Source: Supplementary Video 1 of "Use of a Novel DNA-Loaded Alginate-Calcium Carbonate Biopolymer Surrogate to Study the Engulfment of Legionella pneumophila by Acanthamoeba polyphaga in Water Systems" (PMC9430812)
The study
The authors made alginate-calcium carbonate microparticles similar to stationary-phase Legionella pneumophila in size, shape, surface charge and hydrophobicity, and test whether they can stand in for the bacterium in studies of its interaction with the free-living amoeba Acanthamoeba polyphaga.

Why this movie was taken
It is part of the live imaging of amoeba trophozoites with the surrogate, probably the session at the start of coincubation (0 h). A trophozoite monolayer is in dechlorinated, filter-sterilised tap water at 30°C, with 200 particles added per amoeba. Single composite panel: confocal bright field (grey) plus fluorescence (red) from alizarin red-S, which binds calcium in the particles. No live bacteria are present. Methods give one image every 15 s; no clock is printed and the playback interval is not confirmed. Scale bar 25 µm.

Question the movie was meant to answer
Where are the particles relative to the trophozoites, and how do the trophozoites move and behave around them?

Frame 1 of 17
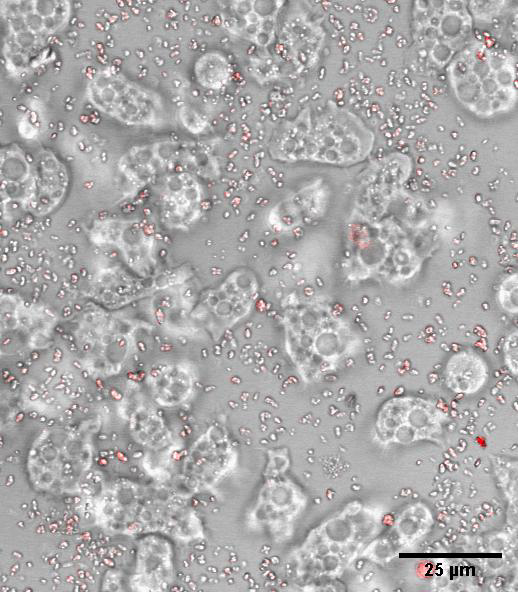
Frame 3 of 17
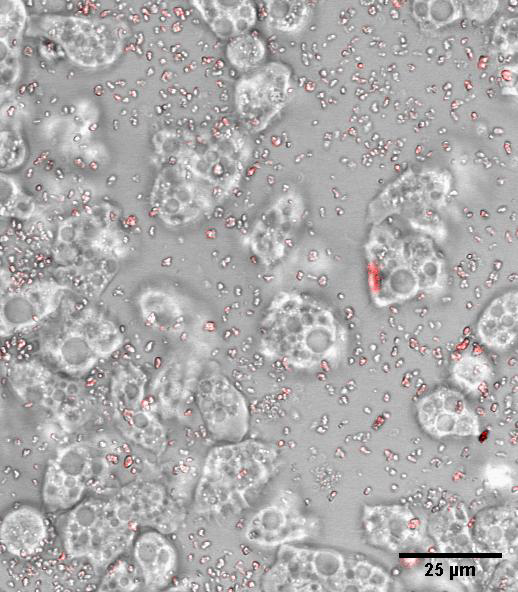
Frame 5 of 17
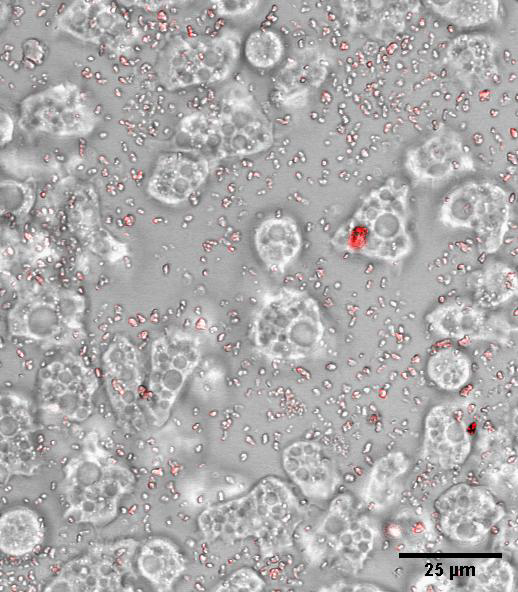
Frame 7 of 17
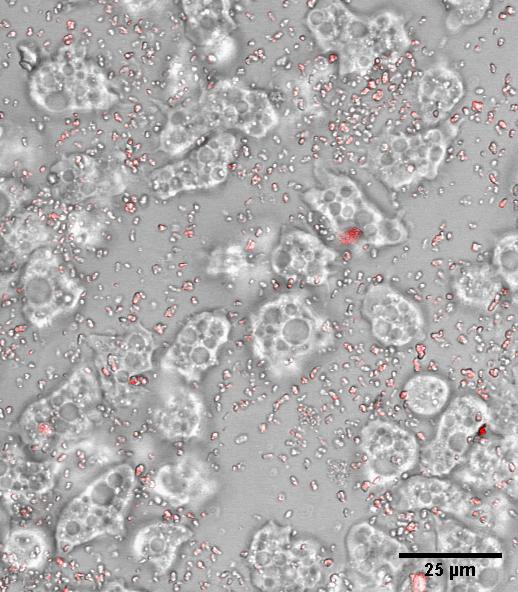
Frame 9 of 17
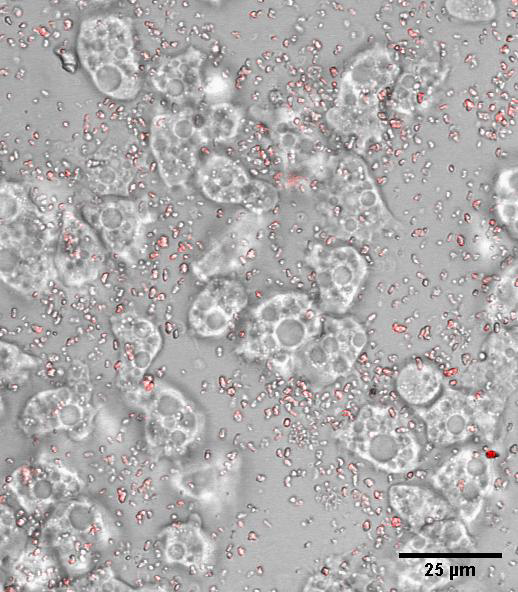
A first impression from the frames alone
Non-motile particles gathered into a compact cluster at amoeba margins and towed, resembling a small 'backpack'. Seen: a loose labelled group lies between two amoebae in frame 4. It is compact at their touching edges in frames 5-6 and stays with one or both cells through frame 11, including about 13 µm of towing at a trailing edge. It is left behind in frame 12 and lies at a cell edge again in frame 13. Free particles of this size should diffuse several micrometres between images, so staying together and moving with a cell implies binding. Established: in other work, Acanthamoeba collects motile bacteria such as Listeria into surface aggregates (backpacks) at the rear before eating them. Inference: physical surface properties alone may start such an aggregate without bacterial motility or effectors, but here it stays small and is shed. Alternatives are a pre-formed calcium-bridged clump that cells happen to push, or different clusters mistaken for one.

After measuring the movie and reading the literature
One amoeba drags a ready-made particle clump
In one event, a small clump of bacteria-sized particles that was already formed stayed beside amoebae and then followed behind one crawling cell for about 14 µm; it did not visibly grow, and how it was held was not tested.

What could not be tested comes first. There is no membrane marker, depth series, cell-free well or bacterial control, so binding is inferred, and the claim rests on one tow in this movie.

A bright clump of about three or four particles lies between two amoebae in frames 4-6, stays with the left one in 7-8, meets a third cell in 9 and sits at its rear in 10-11. In frames 2-9 no step exceeds 2.7 µm; the clump then moves about 14 µm in two frames. The cell goes the same way. Over frames 9-10 its vacuole moves 5.1 µm downward and the clump 5.7; over 9-12 both move about 14 µm downward but drift about 9 µm apart sideways. The clump therefore slips, or is only loosely held, and it stops following in frames 11-12. Free particles behind the cell show no matching flow, though that test lacks a positive control. A trailing clump cannot be pushed.

Other results urge caution. Of three slow clump chains of at least four frames, only this one was towed, and one with no visible attachment for most of its length stayed slow for five frames. Clumps in cell-like areas were re-found within 2.7 µm in 20.5% of cases against 14% in open areas, and within 6 µm about equally often, so general tethering near cells is not shown.

The word 'gathered' fails. A compact chain of the same look is present in frame 1, and area varies from 6 to 14 µm² without sustained growth; the somewhat larger values after frame 4 may be focus. The backpack comparison, itself from memory, covers carriage at most.

In the probable 48 h movie one clump stays at an amoeba's edge through sampled frames 1-40, then is shed. It is probably expelled material. The other two movies show no followable tow.

The paper describes clumps as expelled from 12 h, not towing at 0 h, in the passages read. Figs. 1-3 and S1-S4 were viewed; S1 shows clusters beside a cell at 0 s. Dictyostelium already drags inert particles by unspecific adhesion, and Acanthamoeba binds some coated beads but not others.

Verdict: probably real towing of one ready-made clump, a new case of a known kind and of low interest. One-second imaging with a membrane dye, and counts across many clumps, would settle it.

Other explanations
1. Aggregate built by the amoeba ('backpack'): needs recruitment; no sustained growth and compact at frame 1, but frame 1-2 identity is uncertain; about 10%. 2. Partly engulfed or in a vacuole, then released: z unresolved; about 15% for some frames. 3. Pushed or wedged: can explain frames 4-6, not the trailing frames 9-11; about 5% for the tow. 4. Different clumps mistaken for one: chance neighbours within 2.7 µm are 1-4%, so frames 2-9 are secure; about 15% for 9-11 and 30% after 12. 5. Fluid drag or coincident diffusion: no flow excess found, by a test without positive control; about 10%.

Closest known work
Nearest opened: PMC6364505 (passages): Dictyostelium picks up and drags inert microparticles by unspecific adhesion. Same: towing of non-living cargo. Differs: species and 10-15 µm single particles. PMC10880599 (passages): 3 µm glucan-coated beads adhere to Acanthamoeba castellanii, BSA- or dextran-coated beads negligibly; so adhesion of inert particles depends on coating, which argues against assuming it for any particle. Left as new: one tow of an alginate-carbonate clump by A. polyphaga. The Listeria backpack papers (Doyscher 2013; de Schaetzen 2022) are recalled from memory; searches 22, 26, 27 and 32 did not return them. PMC3682894 and PMC13374856 were opened and had nothing on backpacks in the words searched.

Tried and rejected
Growth as recruitment: no sustained rise. Wider tethering of clumps near cells: 20.5% against 14.1%, crude mask, not evidence. Within 6 µm: 38.6% against 40.2%, no difference. Other long chains as further tows: 0 of 2. Automatic vacuole tracking: wrong in frame 11 and circle fit wrong in 11 and 13. Patch correlation and drift template: no working positive control. s0005 tracker: failed after frame 30.

